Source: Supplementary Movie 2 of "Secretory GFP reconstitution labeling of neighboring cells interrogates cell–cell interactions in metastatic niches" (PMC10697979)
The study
The authors develop a genetically encoded split-GFP reporter, sGRAPHIC, for studying interactions between cancer cells and tissue-resident cells, and test it in co-cultures and in mice. One cell type secretes the C-terminal GFP fragment (sC-GR); the other displays the N-terminal fragment on its plasma membrane through a GPI anchor (N-GR). Neither fragment is meant to fluoresce alone; GFP forms when the two combine.

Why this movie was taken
It is a live test of the reporter in culture. Mouse breast cancer cells E0771/sC-GR (blue nuclei, H2B-Azurite) are co-cultured 1:1 with mouse fibroblasts NIH3T3/N-GR (red nuclei, H2B-mCherry). Green is reconstituted GFP. Single merged panel, confocal; the methods describe images as maximum intensity projections. The printed clock runs from 0 to about 24 h over 97 frames, so about 15 min per frame (the methods state 10 min for time-lapse imaging). Scale bar 50 µm.

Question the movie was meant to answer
Does green signal change during co-culture, and if so when, on which cells and where relative to the other cell type?

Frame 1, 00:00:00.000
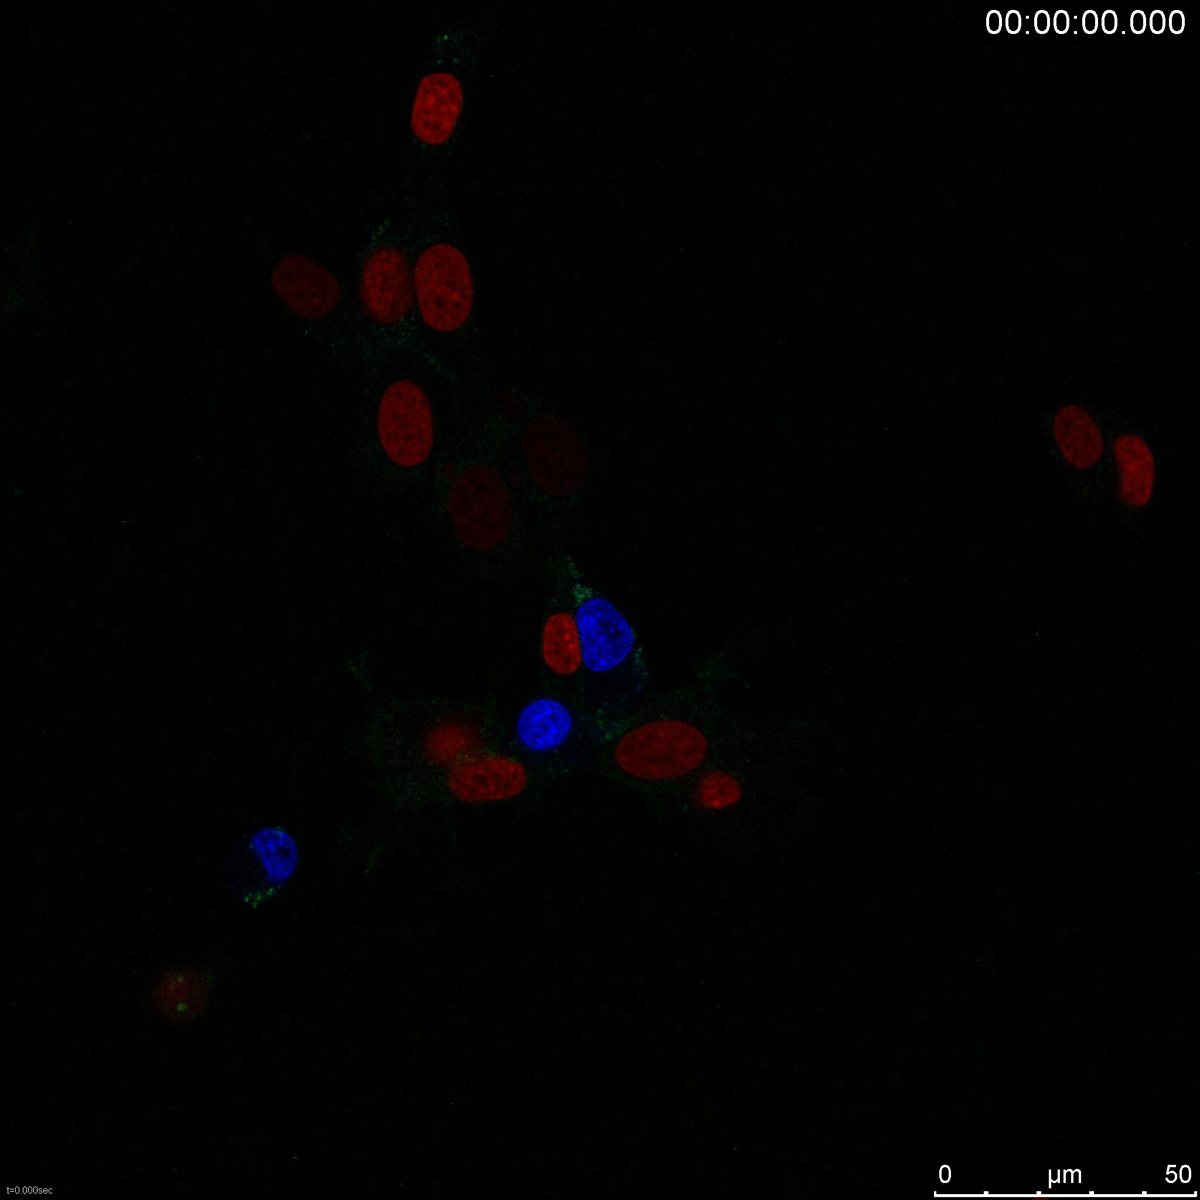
Two cell types here share one fluorophore. E0771 cancer cells, identified by H2B-Azurite nuclei, secrete the C-terminal GFP fragment, while NIH3T3 fibroblasts, identified by H2B-mCherry, hold the N-terminal fragment on the outer face of their plasma membrane by a GPI anchor. Secreted fragment should diffuse from the cancer cell, be captured on nearby fibroblasts and complete GFP there, so the signal should depend on distance from the source. In other split-GFP systems the chromophore forms slowly after complementation (PMC6342966) and assembly is typically irreversible (PMC10654500), so signal should lag contact and then accumulate, with endocytosis possibly carrying it inward.

At clock zero the co-culture has barely any signal. Three cancer cells lie among about fifteen fibroblasts; two sit within the central cluster, one with its nucleus pressed against a fibroblast nucleus, whereas a fibroblast pair lies far off and serves as a distant comparison. Weak puncta beside cancer nuclei, and also near fibroblasts well away from them, emit in the Azurite channel too, so most are probably autofluorescent lysosomes rather than early reconstituted GFP. A faint haze and thin edges around fibroblasts next to the cancer cells, seen only in the GFP channel, may be the first membrane GFP. The cells are already attached, so clock zero probably falls some time after mixing.

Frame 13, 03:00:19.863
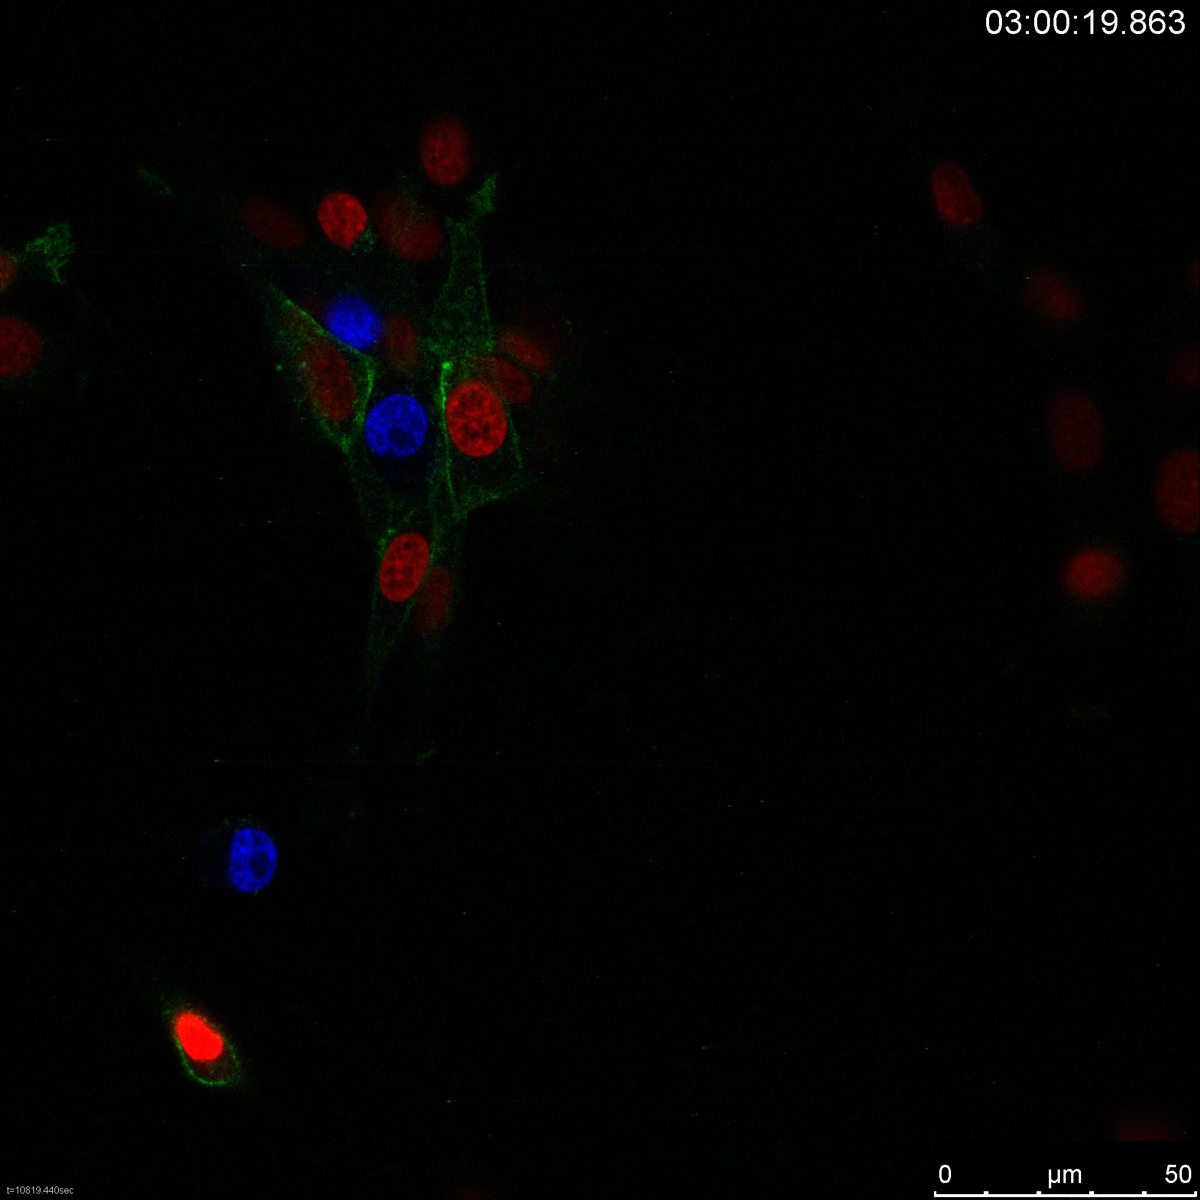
The fibroblasts near cancer cells are now displaying reconstituted GFP, consistent with secreted sC-GR being captured by their anchored N-GR. A faint haze on their lamellae by about 30 to 60 min sharpens into membrane outlines by 1.5 to 2 h and keeps strengthening, a gradual rise that fits capture plus chromophore maturation. Meanwhile the fibroblasts gather around the two central cancer cells, and signal is strongest where they abut them, though stacked or edge-on membrane would also look brighter there. Whole fibroblasts are outlined, probably because anchored GFP diffuses laterally, as in a related GPI-anchored split-GFP design whose GFP spreads over the recipient cell's whole membrane (PMC7468259), or because secreted fragment reaches all sides.

The lone fibroblast about 35 µm from the solitary cancer cell also gains a rim, suggesting that close nuclear apposition is unnecessary, although unlabelled processes could touch. Fibroblasts more than 100 µm from the cluster stay essentially dark. One labelled fibroblast at the field's edge may have an unseen source.

The puncta beside cancer nuclei thin out as membrane signal rises, and those still visible emit in the Azurite channel too; both favour autofluorescence over captured reporter.

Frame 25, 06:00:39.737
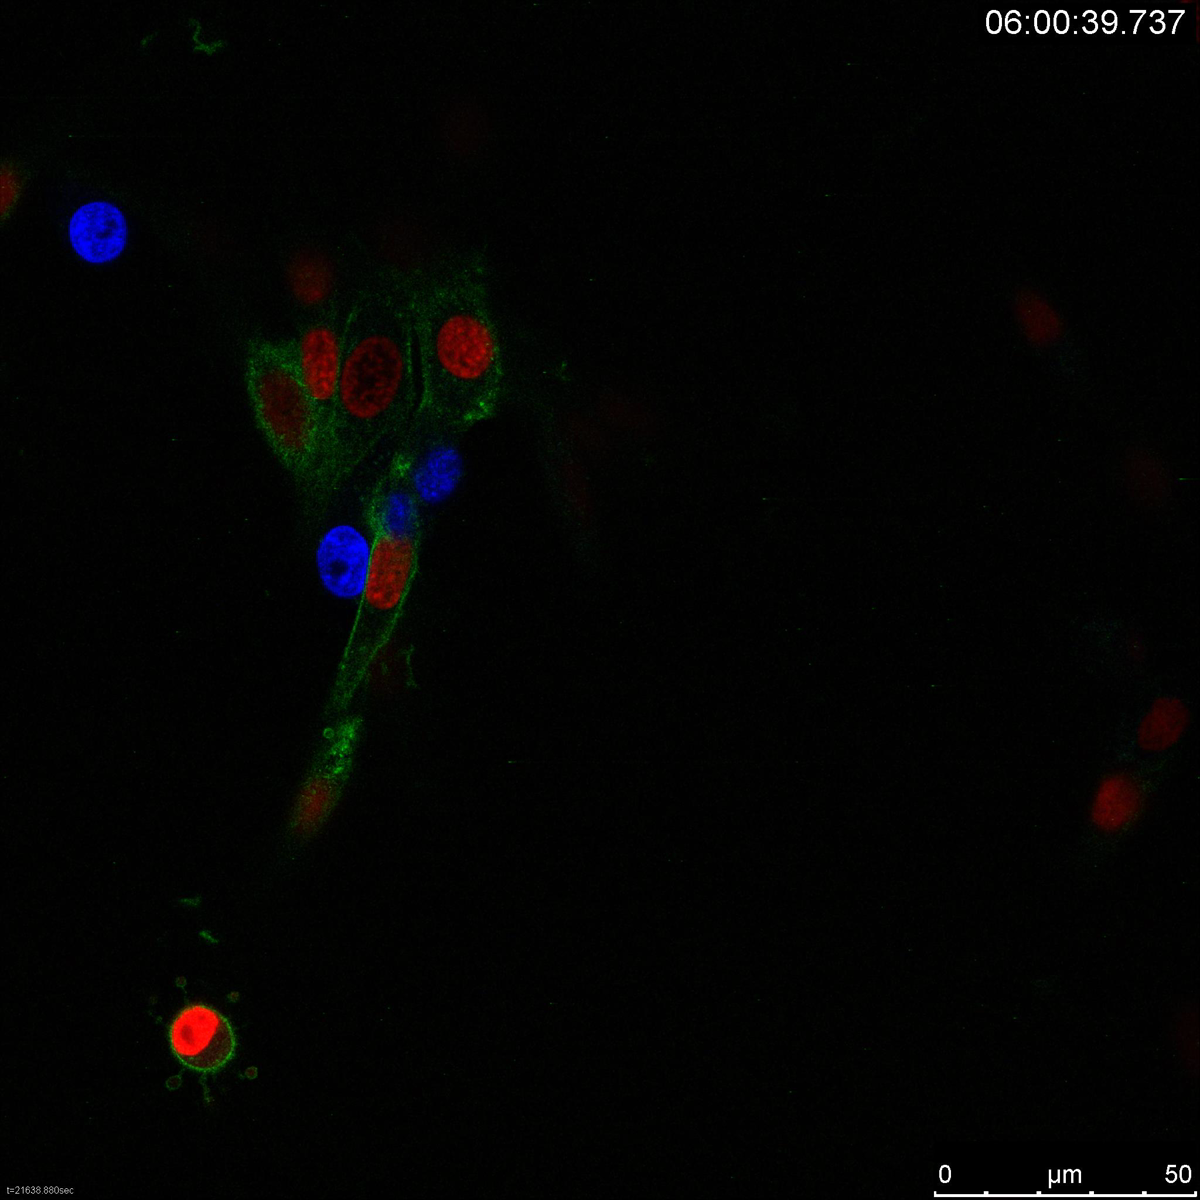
The fibroblasts keep their reconstituted GFP through division and after cancer cells move away, so the reporter records past exposure as well as present proximity. At 4 h a central cancer cell and the fibroblast beside it are both in mitosis: the fibroblast is ringed by membrane GFP, while the cancer cell remains unlabelled, as expected if N-GR captures the secreted fragment. Both divide, and the fibroblast's apparent daughters are GFP-outlined, probably by inheriting labelled membrane, though new capture could add to it.

One central cancer cell leaves the cluster, while the solitary one migrates about 60 µm to press against a fibroblast. The lone fibroblast it left keeps its rim, then rounds up with small labelled blebs or retraction-fibre tips, from detachment or stress.

Perinuclear rings and grains of GFP appear in one fibroblast by 5 h and in the elongated one by 6 h, suggesting endocytosis or macropinocytosis, although folded surface membrane is possible. Distant fibroblasts show at most a trace.

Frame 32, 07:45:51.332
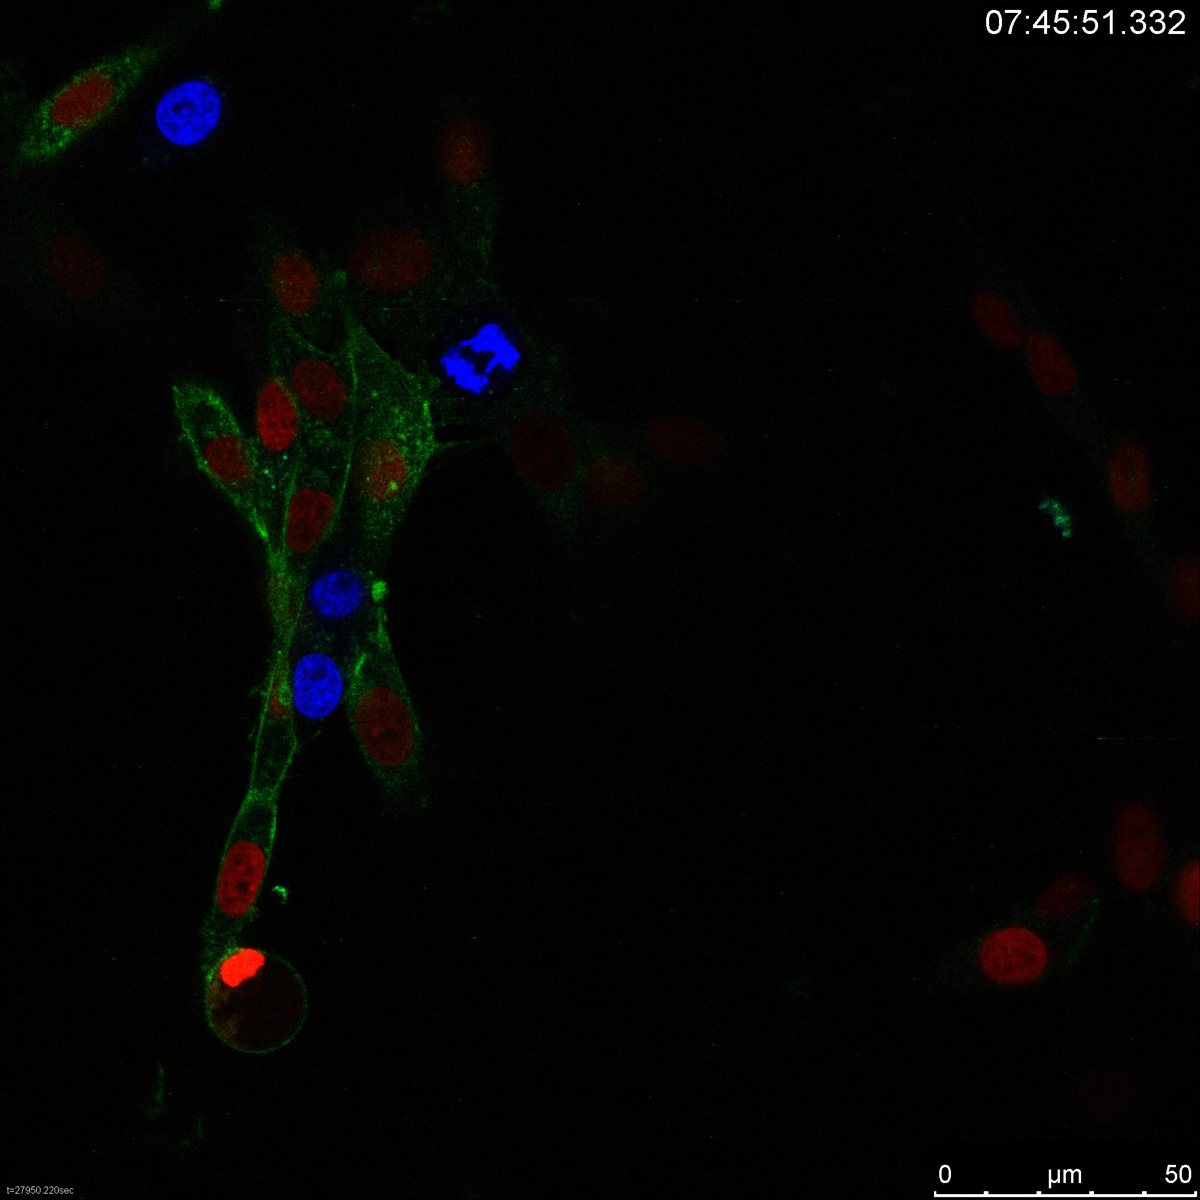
Two more fibroblasts in the cluster divide, which strengthens the case that reconstituted GFP is being internalised. One has condensed chromosomes at 6:15. The other rounds up by 6:30 and at 7:00 is a daughter pair, each ringed by GFP with separate grains inside the rim, where folded surface membrane is a less likely explanation. The daughters respread within about 15 min, still labelled. The once-solitary cancer cell climbs about 50 µm through the cluster in an hour and enters mitosis by 7:30 on its far side, with no GFP rim of its own, again as expected if only N-GR captures. Grains dot the spread fibroblast beside it.

At the field's edge, a fibroblast with a cancer cell close by brightens from about 7:15 to 7:45 into granular GFP. New capture is plausible, but it also moves into view and may carry earlier label. Distant fibroblasts remain nearly dark.

The rounded fibroblast is now probably dying rather than merely detaching: its chromatin compacts against one side while its thinly GFP-rimmed membrane balloons from about 12 to 19 µm. The cause cannot be determined here.

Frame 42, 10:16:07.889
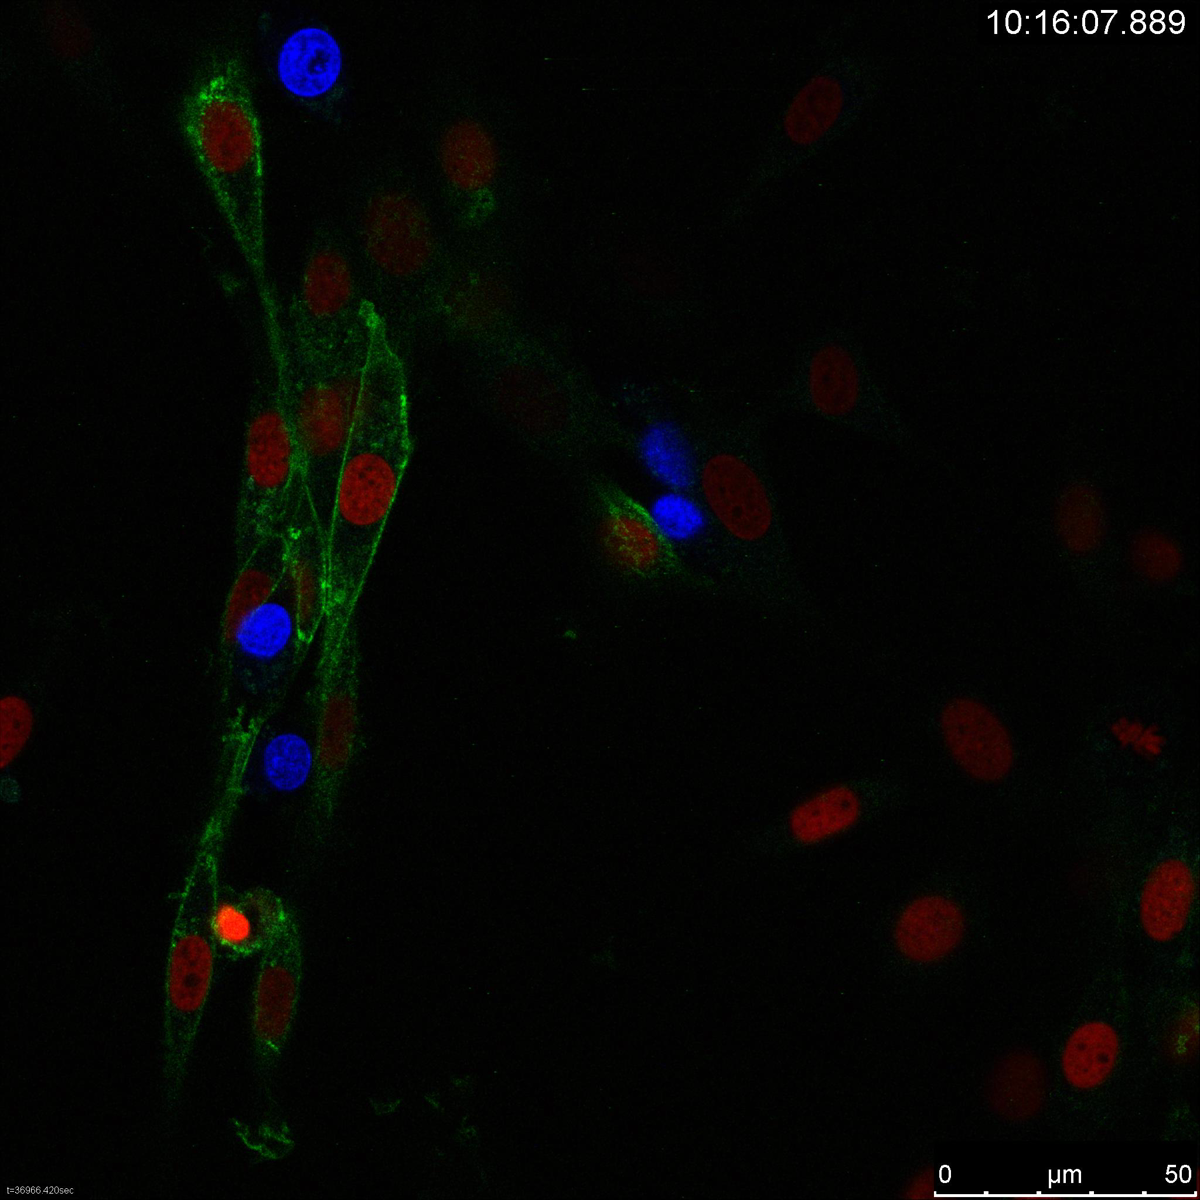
The cancer cell caught in mitosis divides by 8:15, and its daughters carry the secreted source nearly 50 µm away, giving the clearest case yet of new labelling. They migrate off the cluster toward two nearly dark fibroblasts; one gains grains of reconstituted GFP from about 9:30 to 9:45 and by 10:16 is brightest along the side touching a daughter, as local capture would predict. A focus shift could contribute. The fibroblast on the daughters' other side stays almost dark, perhaps from lower N-GR or a shorter exposure, so proximity alone does not set brightness.

In the distant, cancer-free area, fibroblasts remain near-dark, and one at metaphase shows no GFP rim, so rounding alone does not create the rims seen on dividing cells near cancer cells.

The ballooned fibroblast shrinks from about 8:15 and has collapsed by 8:45, which supports death. Its compact chromatin fades at 9:00, then returns to view, probably through a change of depth, and now sits in GFP-labelled membrane between two fibroblasts: its own debris, or possibly a corpse being engulfed.

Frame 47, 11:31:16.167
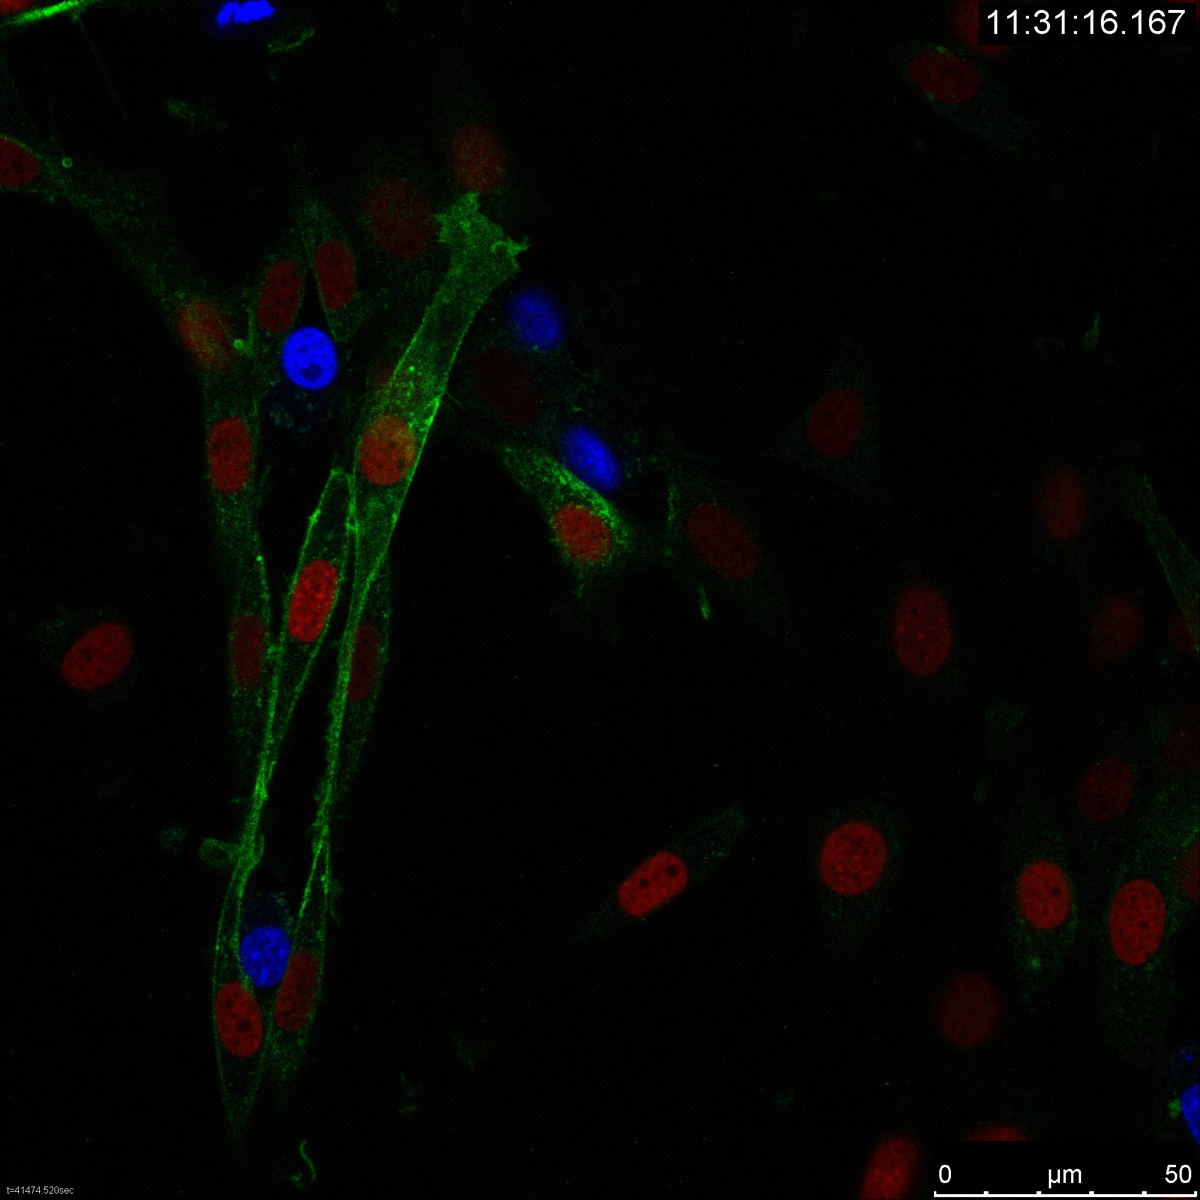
The two cancer cells inside the bundle travel along the fibroblasts in opposite directions, about 55 µm and 40 µm, so the sC-GR source keeps moving while the fibroblasts keep their GFP. The fibroblasts may serve as tracks. Each cancer cell carries only dim puncta beside its nucleus and no rim, probably autofluorescence that never fully vanished.

The dividing pair's daughters separate and head back toward the cluster. The fibroblast they touched keeps grainy GFP, strongest along the side facing the remaining daughter, which makes a mere focus shift less likely. Its less-labelled neighbour now shows a faint edge on the side the daughters occupied, hinting at slower capture.

The long fibroblast advances a broad, ruffled lamella labelled across its surface, so reconstituted GFP does not noticeably stop migration. Another strongly labelled fibroblast leaves the cluster, exporting its label. The corpse's chromatin dims and is out of view by 11:31; since it has faded and returned before, a change of depth is as likely as engulfment or degradation.

The distant area is no longer cancer-free: a cancer cell appears at its edge from 10:31, though most fibroblasts there remain faint.

